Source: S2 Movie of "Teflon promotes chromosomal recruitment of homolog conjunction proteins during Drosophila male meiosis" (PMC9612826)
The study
Drosophila males pair homologous chromosomes into bivalents without crossovers, using the proteins SNM, UNO, MNM and TEF. The authors tag, remove or overexpress these proteins and follow them in spermatocytes and other cells.

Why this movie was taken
It is part of the description and measurement of UNO on bivalents. One living spermatocyte in early prometaphase I expresses UNO with mCherry at one end and EGFP at the other (bam-GAL4 driver). Green is presumably EGFP, magenta mCherry, and white their overlap. The large yellow circle marks the signal on the sex chromosome bivalent, the smaller ones signals on autosomal bivalents; circles were added for quantification. Display brightness was raised, so the sex chromosome signal is saturated. Spinning disc z-stacks; clock in h:min:sec, 0:00:00 to 0:05:10, about 10 s per frame. The printed 5 µm bar may be in rescaled units (voxels were enlarged for analysis), making it about 1.3 µm in reality.

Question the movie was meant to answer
What do the UNO signals on the sex chromosome and autosomal bivalents look like over time, in each colour?

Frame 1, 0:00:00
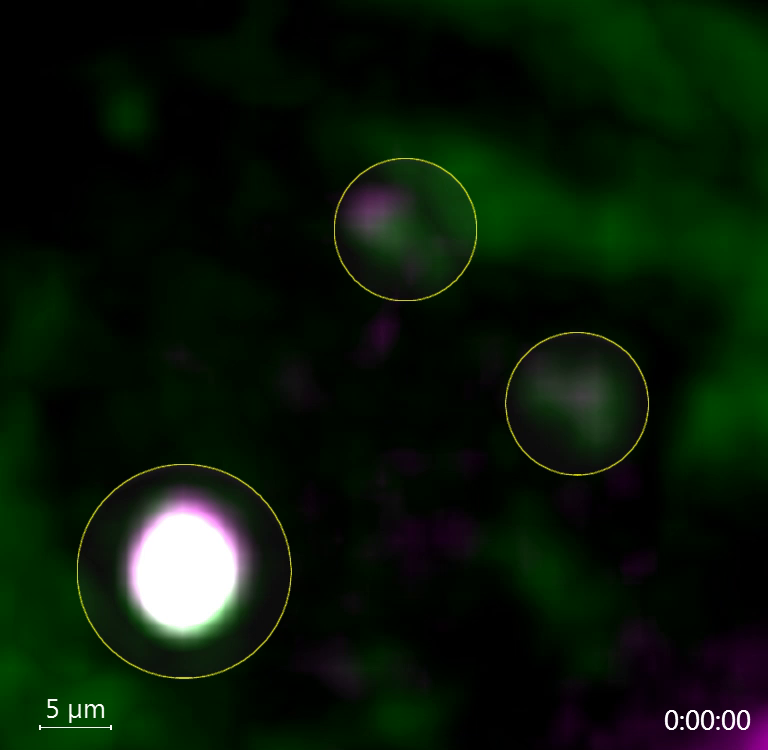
In a *Drosophila* spermatocyte, homologs stay joined without crossovers, and conjunction proteins do the work chiasmata do elsewhere. Earlier work places SNM, UNO and MNM on both the sex chromosome and autosomal bivalents, with TEF needed for autosomes; X and Y pair mainly through their rDNA repeats. This linkage must withstand spindle pulling until anaphase I, when separase is known to cleave UNO (PMC7529252). With mCherry at one end of UNO and EGFP at the other, coincident tags are expected from intact protein, although coincidence alone cannot prove it. The movie asks how UNO on each bivalent looks and whether both tags persist in early prometaphase I; this bam-GAL4-driven copy may exceed the native amount.

At the start, UNO is concentrated in one compact, slightly oval body on the sex chromosome bivalent, with both tags strongly overlapping. The two circled autosomal bivalents carry far less, as faint, patchy signals; display saturation hides the true ratio. This matches other work, in which UNO foci coalesce into one bright dot on X-Y while autosomal dots barely exceed a diffuse signal (PMC7529252). The three sites lie well apart, fitting bivalents not yet gathered at a metaphase plate, though chromosomes and spindle are unlabelled. mCherry is slightly displaced from EGFP on the autosomes and hardly at all on the sex bivalent; movement between exposures or channel misalignment could do this, and one frame cannot tell. The hazy EGFP-channel signal around the darker central region is probably cytoplasmic background or autofluorescence.

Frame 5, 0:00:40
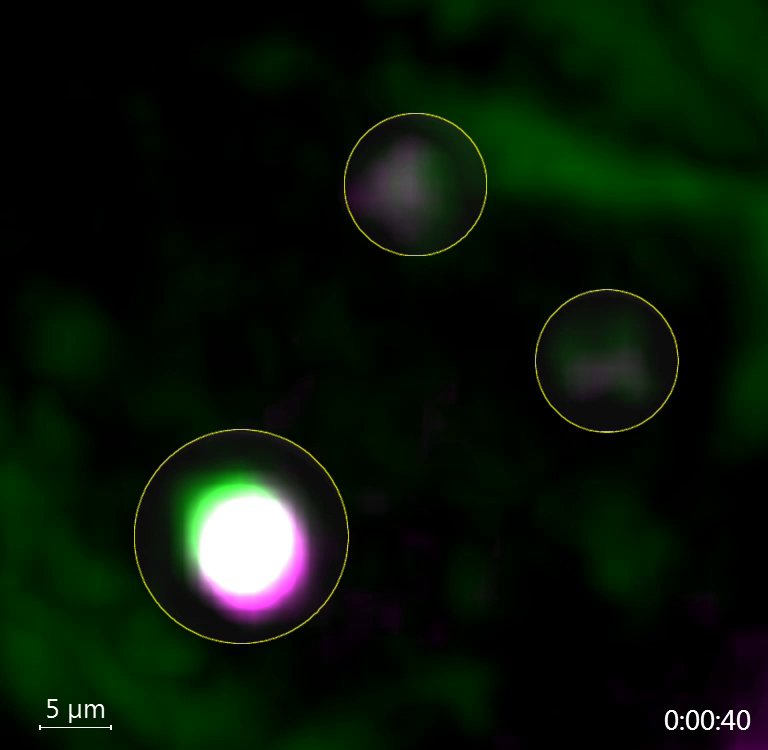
The three bivalents drift together while their UNO stays in place, which looks more like slow carriage with the cell than individual pulling. Over 40 s each moves about 0.8–1.2 µm (if the rescaled bar is right) in broadly the same direction, and the surrounding cytoplasm moves about as far. The upper autosomal bivalent jerks sideways and returns in the first 20 s, but the cytoplasm beside it does the same. Only the sex bivalent clearly outruns its surroundings, by roughly half a micrometre after 0:00:20. In other spermatocytes, kinetochores move little and in concert for about five minutes after nuclear envelope breakdown, before microtubules catch them (PMC5957430); this cell may still be in that phase, but the breakdown is not shown.

The mCherry offset on the sex bivalent swings around between frames, and at 0:00:40 it points differently on each bivalent, so a fixed channel misalignment cannot explain it. At 0:00:20 and 0:00:30 it points the way EGFP appears next, as expected if mCherry is recorded after EGFP on a moving chromosome; ends of UNO separating is less likely. UNO remains one compact body there, without splitting. The autosomal patches keep both signals, but their changing shapes are within noise.

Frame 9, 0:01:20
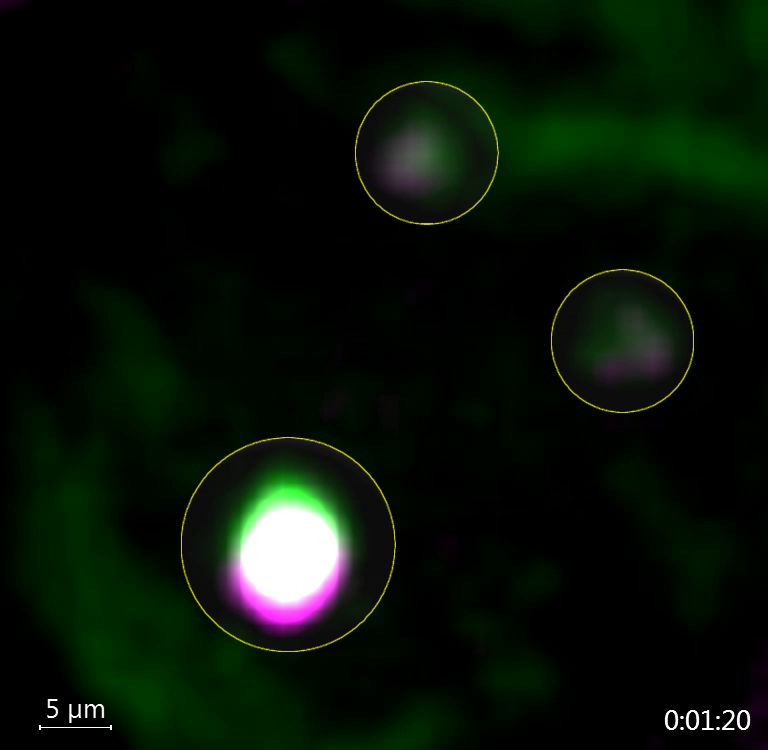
The sex bivalent now advances further than the autosomes while its UNO-marked linkage stays together, but it goes largely where the cytoplasm goes. It travels toward the middle of the chromosome region and dips in the last 10 s, covering roughly 0.8 µm if the rescaled bar is right, and the surrounding cytoplasm shifts by a similar amount along that axis. Both autosomal bivalents lag behind this flow and move 0.5–0.7 µm, mostly away from the sex bivalent. Their lag means the three are not simply carried as one rigid group; rotation or deformation of the cell, resistance from early spindle fibres, or weak microtubule pulling could each cause it, and none is labelled. No step exceeds about half a micrometre in 10 s, so nothing here looks like a sudden kinetochore capture.

The UNO tags on the sex bivalent come almost into register at 0:01:00, then separate again with mCherry offset in a new direction. Such reversibility argues against cleavage parting the two ends and fits movement between exposures. Both autosomes retain faint UNO in both channels, with no clear loss.

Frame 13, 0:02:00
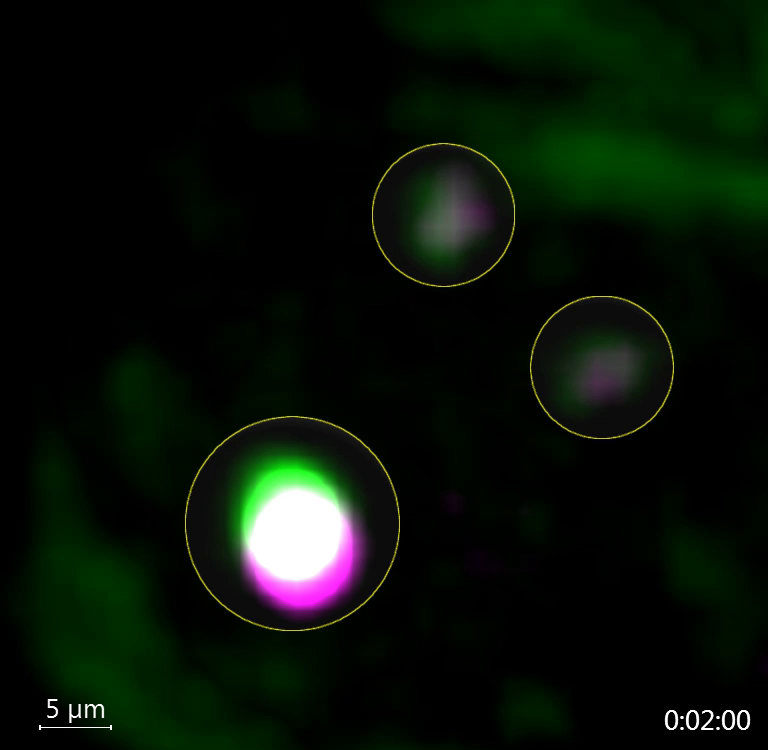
The sex bivalent makes the first fast jump of the movie, and the three bivalents end this interval closer together with UNO still marking each one. For the first 30 s all three drift slowly the same way, probably carried in part by the cell or spindle, as the surrounding cytoplasm shifts too. Then the sex bivalent abruptly reverses and travels about 1.1 µm toward the autosomes within 10 s (if the rescaled bar is right), while the upper autosomal bivalent keeps coming the other way, the lower one barely moves and the cytoplasm hardly shifts. Shared drift cannot do this. In other spermatocytes, sudden jumps of this kind require kinetochores and microtubules and mark the start of their interaction (PMC5957430); probably a kinetochore of the sex bivalent has now been caught, though neither partner is labelled. The gaps between bivalents shrink by roughly 10–20%, which could be early gathering, but rotation in depth could shorten them too.

UNO on the sex bivalent stays one compact body through this fast move, with no sign that the linkage gives way. The mCherry offset switches direction repeatedly without widening progressively, again unlike cleavage. Both autosomes keep faint signal from both tags.

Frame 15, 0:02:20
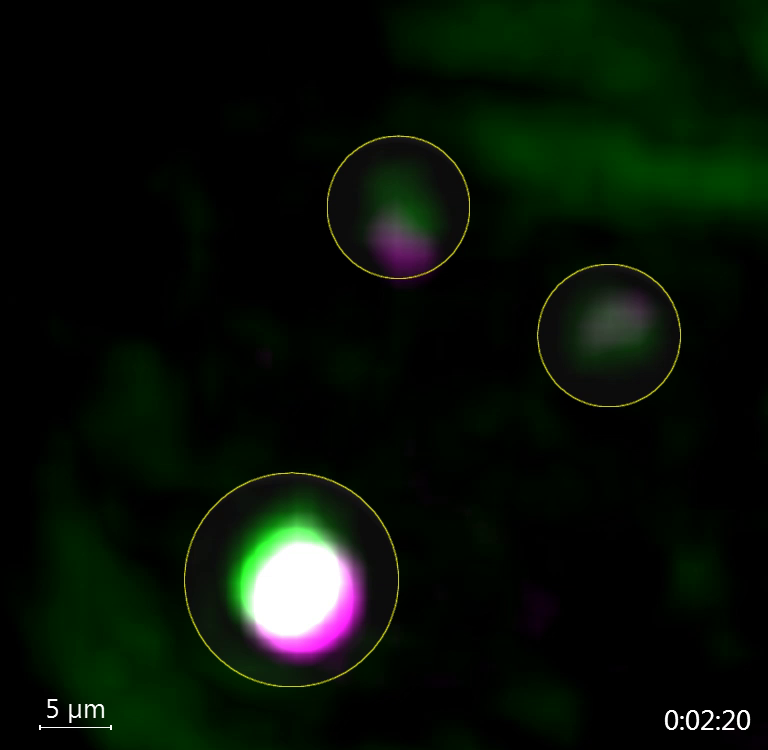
The early gathering I suggested has undone itself: the three bivalents move apart again, so that approach was a reversible excursion rather than lasting progress toward a metaphase plate. The sex bivalent swings back from the autosomes by about 0.8 µm in 10 s (if the rescaled bar is right), then slows. Only then do the autosomes make their larger moves, the upper one sideways and the lower one away from the sex bivalent. Both of their gaps to the sex bivalent widen by about 15%, and the gap between them by less, while the surrounding cytoplasm shifts little. Staggered, divergent moves probably reflect kinetochores that capture, lose or change microtubules independently, though rotation in depth could contribute.

UNO on the sex bivalent holds together through the reversal, but its outline changes: from 0:02:10 a small tip begins to project from the end facing the autosomes, clearest with EGFP. The body had been slightly elongated in that direction, so a small UNO site that was merged with it may be starting to stand apart. The two main tags come nearly into register as the bivalent slows, then part again, while mCherry is displaced in different directions on the two autosomes. This still fits movement between exposures better than cleavage. Both autosomes retain both tags faintly.

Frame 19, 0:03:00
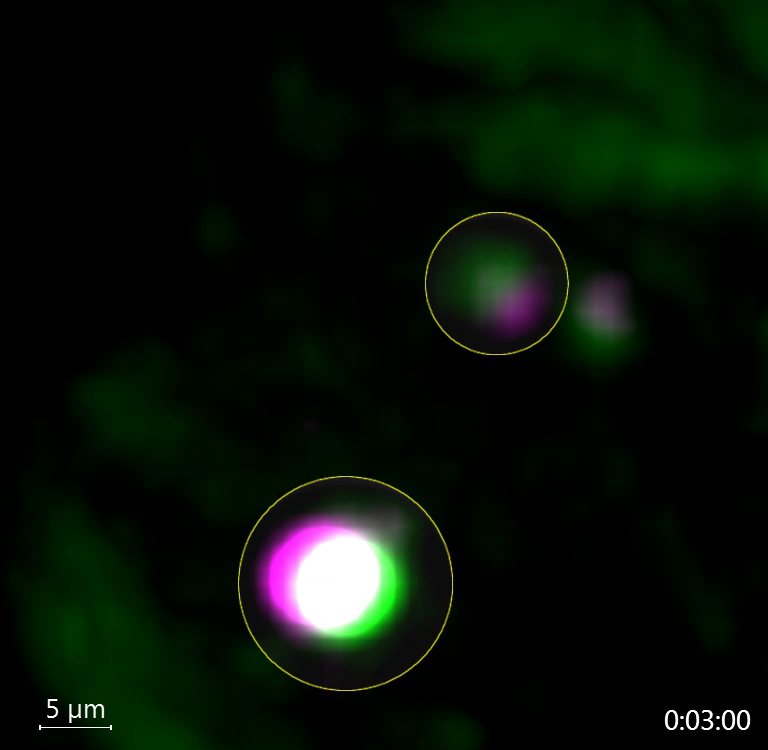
The upper autosomal bivalent makes the fastest move so far, jumping toward the middle of the chromosome region and its autosomal neighbour while keeping its faint UNO. It shifts by under 0.4 µm, then covers about 1.8 µm in the next 10 s (if the rescaled bar is right), and the gap between the autosomes has roughly halved by 0:03:00. The lower autosome and surrounding cytoplasm shift little, so this is not whole-cell drift. Probably a kinetochore was captured and carried along microtubules, perhaps by dynein, as inferred for similar jumps in other spermatocytes (PMC5957430 for microtubule transport); movement in depth is hidden.

The sex bivalent lurches at 0:02:40, when its tags part widely, but they largely re-overlap 10 s later. Both tags outline the same round body, and from 0:02:30 both also mark its small protrusion, so the whole UNO assembly moved between exposures rather than its ends separating. By 0:03:00 the protrusion has swung about 50° around the body, so the sex bivalent is turning or the small site is moving over it. Likewise, mCherry on the upper autosome was displaced along its coming path just before the jump.

The lower autosome's UNO gathers from a patchy signal into a more compact spot and brightens by roughly half in both tags, while the upper one's changes less. Its scattered dots may be coalescing, as autosomal dots do around nuclear envelope breakdown (PMC9359577), or it may lie better in the imaged depth. It loses its circle at 0:03:00 but retains both tags.

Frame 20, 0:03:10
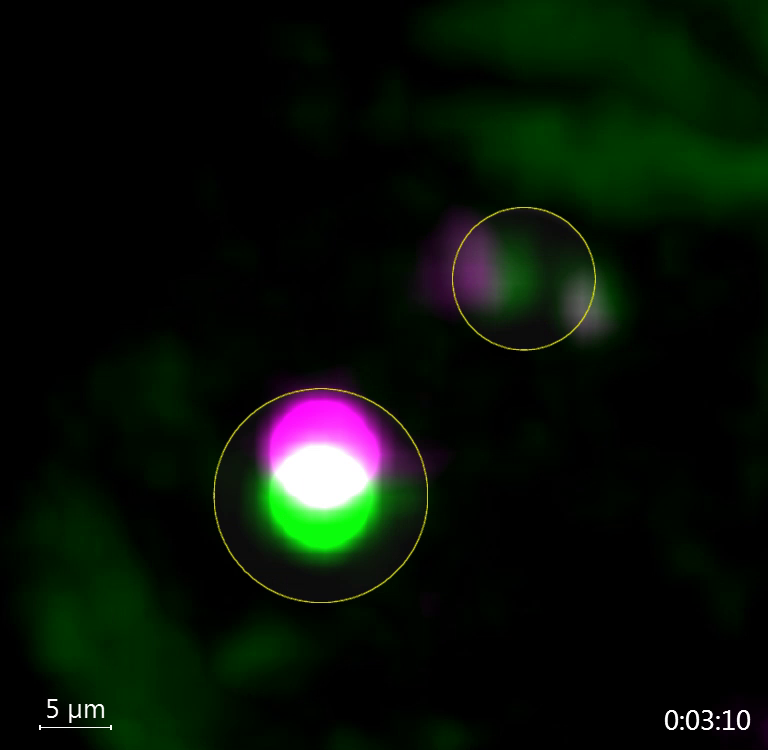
The sex bivalent is now pulled rapidly toward the autosomes and turns as it goes, while its UNO travels as one compact body, so the X-Y linkage shows no sign of yielding. Its EGFP signal moves about 1.6 µm in 10 s (if the rescaled bar is right) while the surrounding cytoplasm changes little, so local force, probably from kinetochore microtubules, is likelier than whole-cell drift. Its small protrusion swings a further 45–50° around the body in the same 10 s, as if the pull is also reorienting the bivalent. Its gap to the upper autosome shrinks by about 14%, but the earlier reversal warns against calling this congression.

The tags now part widely, with mCherry leading along the direction of travel. Both still form similar round bodies with the protrusion on the same side, as expected if mCherry is recorded after EGFP on a moving bivalent; cleavage need not produce this.

The upper autosome's EGFP edges toward its neighbour, but its mCherry lies on the opposite side, perhaps catching a rebound. Both autosomes retain both tags, though their shared circle misses much of the upper one's mCherry.

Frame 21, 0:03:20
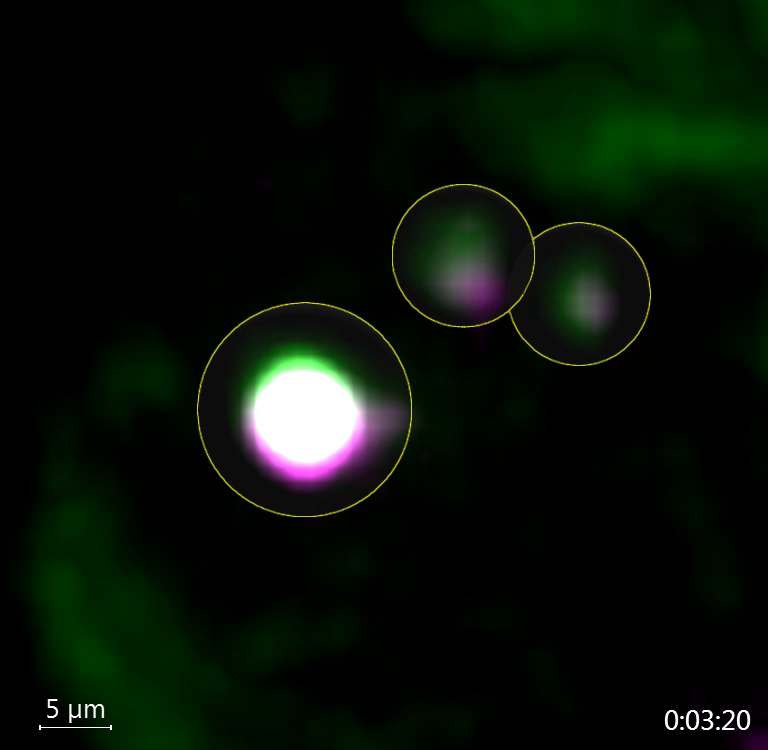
The sex bivalent continues toward the autosomes, then probably begins to fall back, while its UNO-marked linkage holds. EGFP travels another 1.6 µm or so (if the rescaled bar is right), almost the way mCherry was already displaced at 0:03:10. mCherry now lies slightly behind. If it is recorded second, the pull has stalled or reversed between exposures. The tags again overlap across most of the body, and its sideways protrusion carries both, supporting one intact UNO assembly rather than cleaved ends moving apart. The protrusion hardly turns further, so the fast reorientation has paused.

The upper autosome's EGFP shifts about 0.9 µm away from its neighbour, close to where mCherry lay before. This supports the rebound I suspected: the fast approach was temporary, not a stable pairing of positions. Its mCherry now points between the neighbour and the sex bivalent, so its next move is not clear. The lower autosome barely moves, favouring forces on individual bivalents, probably from unstable kinetochore attachments. Both autosomes, circled separately again, retain faint signal from both tags.

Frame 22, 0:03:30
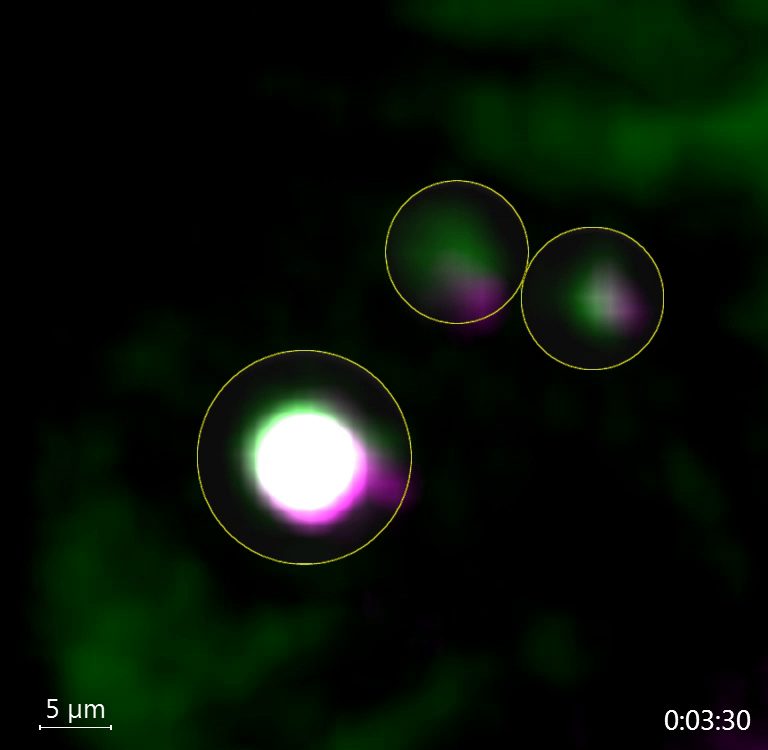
The sex bivalent falls back from the autosomes as suspected, with its UNO assembly still one compact body. It retreats about 0.9 µm in 10 s (if the rescaled bar is right), the way mCherry already pointed. The upper autosome stays almost in place and the lower one edges outward, so all gaps widen by roughly 11–18%. This is another reversal rather than lasting congression, probably from unstable kinetochore attachments.

The sex bivalent may be turning again. Its main bodies overlap closely, but mCherry in the sideways protrusion lies farther round than the faint EGFP there, in the same sense as its earlier swing, as if the protrusion moved between exposures; uneven cleavage is not excluded.

mCherry is displaced broadly the same way on all three bivalents, suggesting shared movement between exposures. Both autosomes retain both tags, though the upper one's barely overlap.

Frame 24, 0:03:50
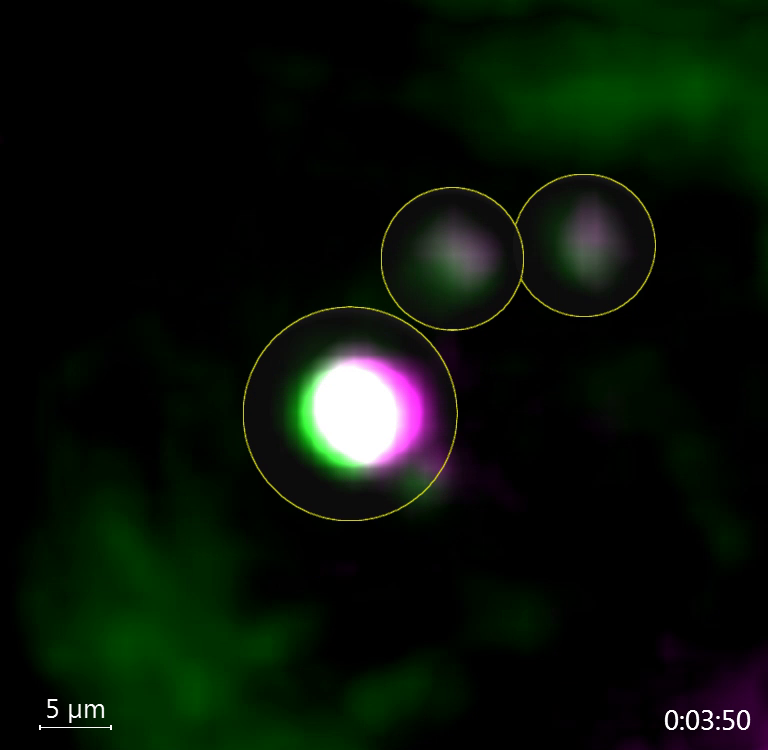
The sex bivalent swings back toward the autosomes and appears to turn as it goes, while its UNO stays one compact body. Over the first 10 s it moves across while the upper autosome comes to meet it and the lower one heads the other way, so each is probably feeling its own kinetochore pulls. Then all three shift broadly the same way, as does some nearby cytoplasm, so whole-cell or spindle drift probably adds to this; the sex bivalent still moves furthest, about 0.8 µm (if the rescaled bar is right). Its gap to the upper autosome shrinks by roughly a quarter, but earlier approaches reversed.

The sideways protrusion holds both tags and swings progressively farther round the main body, supporting rotation. At 0:03:50 its tags part in much the same direction as the body's, making uneven cleavage less likely. The upper autosome's tags, barely overlapping before, largely re-overlap, so that separation was temporary. Both autosomes retain both tags faintly.

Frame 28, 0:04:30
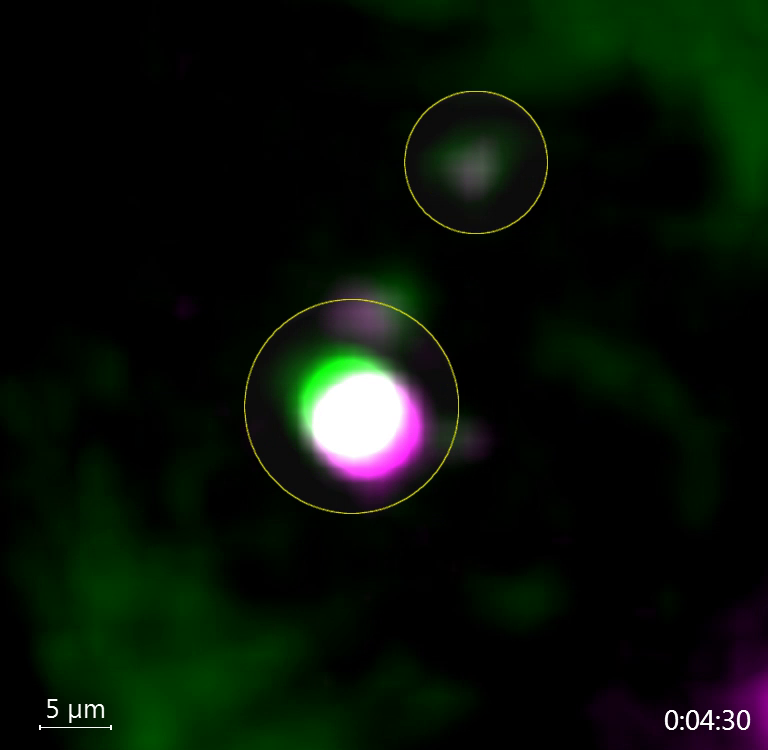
The chromosomes now regroup around the sex bivalent: both autosomes swing the same way round it while one moves in close. Their directions from it turn by roughly 15–30° in 40 s, as does its sideways protrusion, so the spindle or chromosome group probably rotates together; much of the surrounding cytoplasm shifts less. Rotation in this plane cannot explain the nearer autosome roughly halving its gap to the sex bivalent, so it is probably also moved by its own kinetochore microtubules, or by the growing spindle, which in other spermatocytes sweeps bivalents toward the centre even without kinetochores (PMC5957430). The sex bivalent jostles but ends almost where it began.

On both autosomes, mCherry repeatedly points where EGFP appears next, strengthening the case that mCherry is recorded second. The sex bivalent's tags swap sides, nearly coincide at 0:04:10, then part, so this is not progressive cleavage. The nearer autosome loses its circle but keeps both tags.

The protrusion now resolves into a small UNO site standing off from the body, with faint signal from both tags still filling the space between. It could be an extension of X-Y chromatin, or the chromosome 4 bivalent, which usually shares the sex chromosome territory until condensation separates them (PMC9359577); blur between two nearby sites could mimic a bridge.

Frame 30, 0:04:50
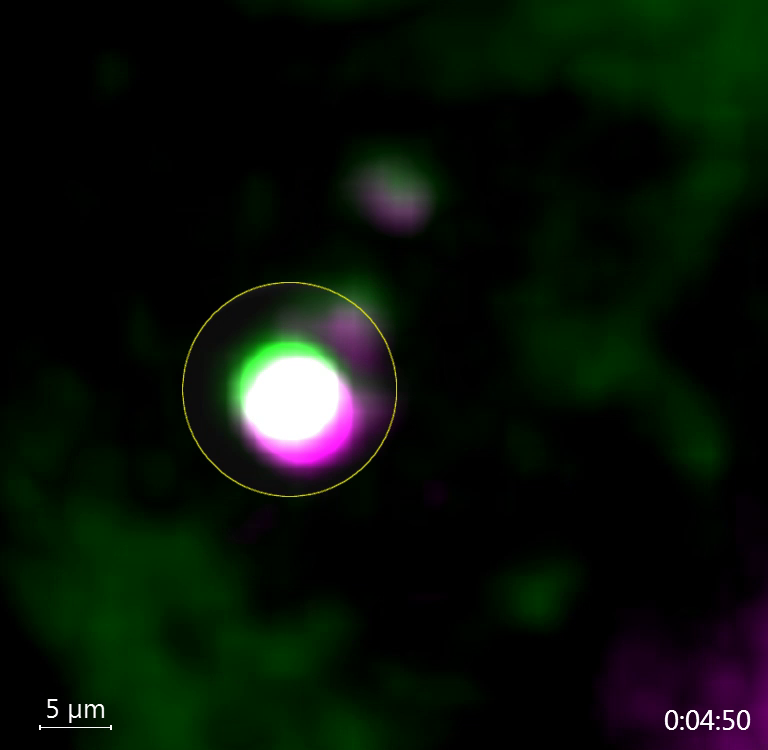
The chromosomes move as a loose group, then draw closer, with UNO still marking all three bivalents. They move modestly for 10 s; then the sex bivalent shifts about 0.8 µm and the farther autosome about 1.2 µm (if the rescaled bar is right) in much the same direction. The cytoplasm hardly follows, so the spindle or chromosome group is likelier to be moving than the whole cell. The farther autosome also closes its gap to the sex bivalent by roughly 14%, probably through its own kinetochore pulls. The nearer autosome stays close while shifting position.

At 0:04:40 the tags part differently at each site; by 0:04:50 mCherry is displaced broadly the same way on all three, as if they moved together between exposures. The sex bivalent's tags swap sides twice without lasting separation, again unlike cleavage. The farther autosome loses its circle but keeps both tags.

The small site stays linked to the sex bivalent by faint signal, then draws in against its body. A separate chromosome kept nearby or a flexible part of the sex bivalent both remain possible.

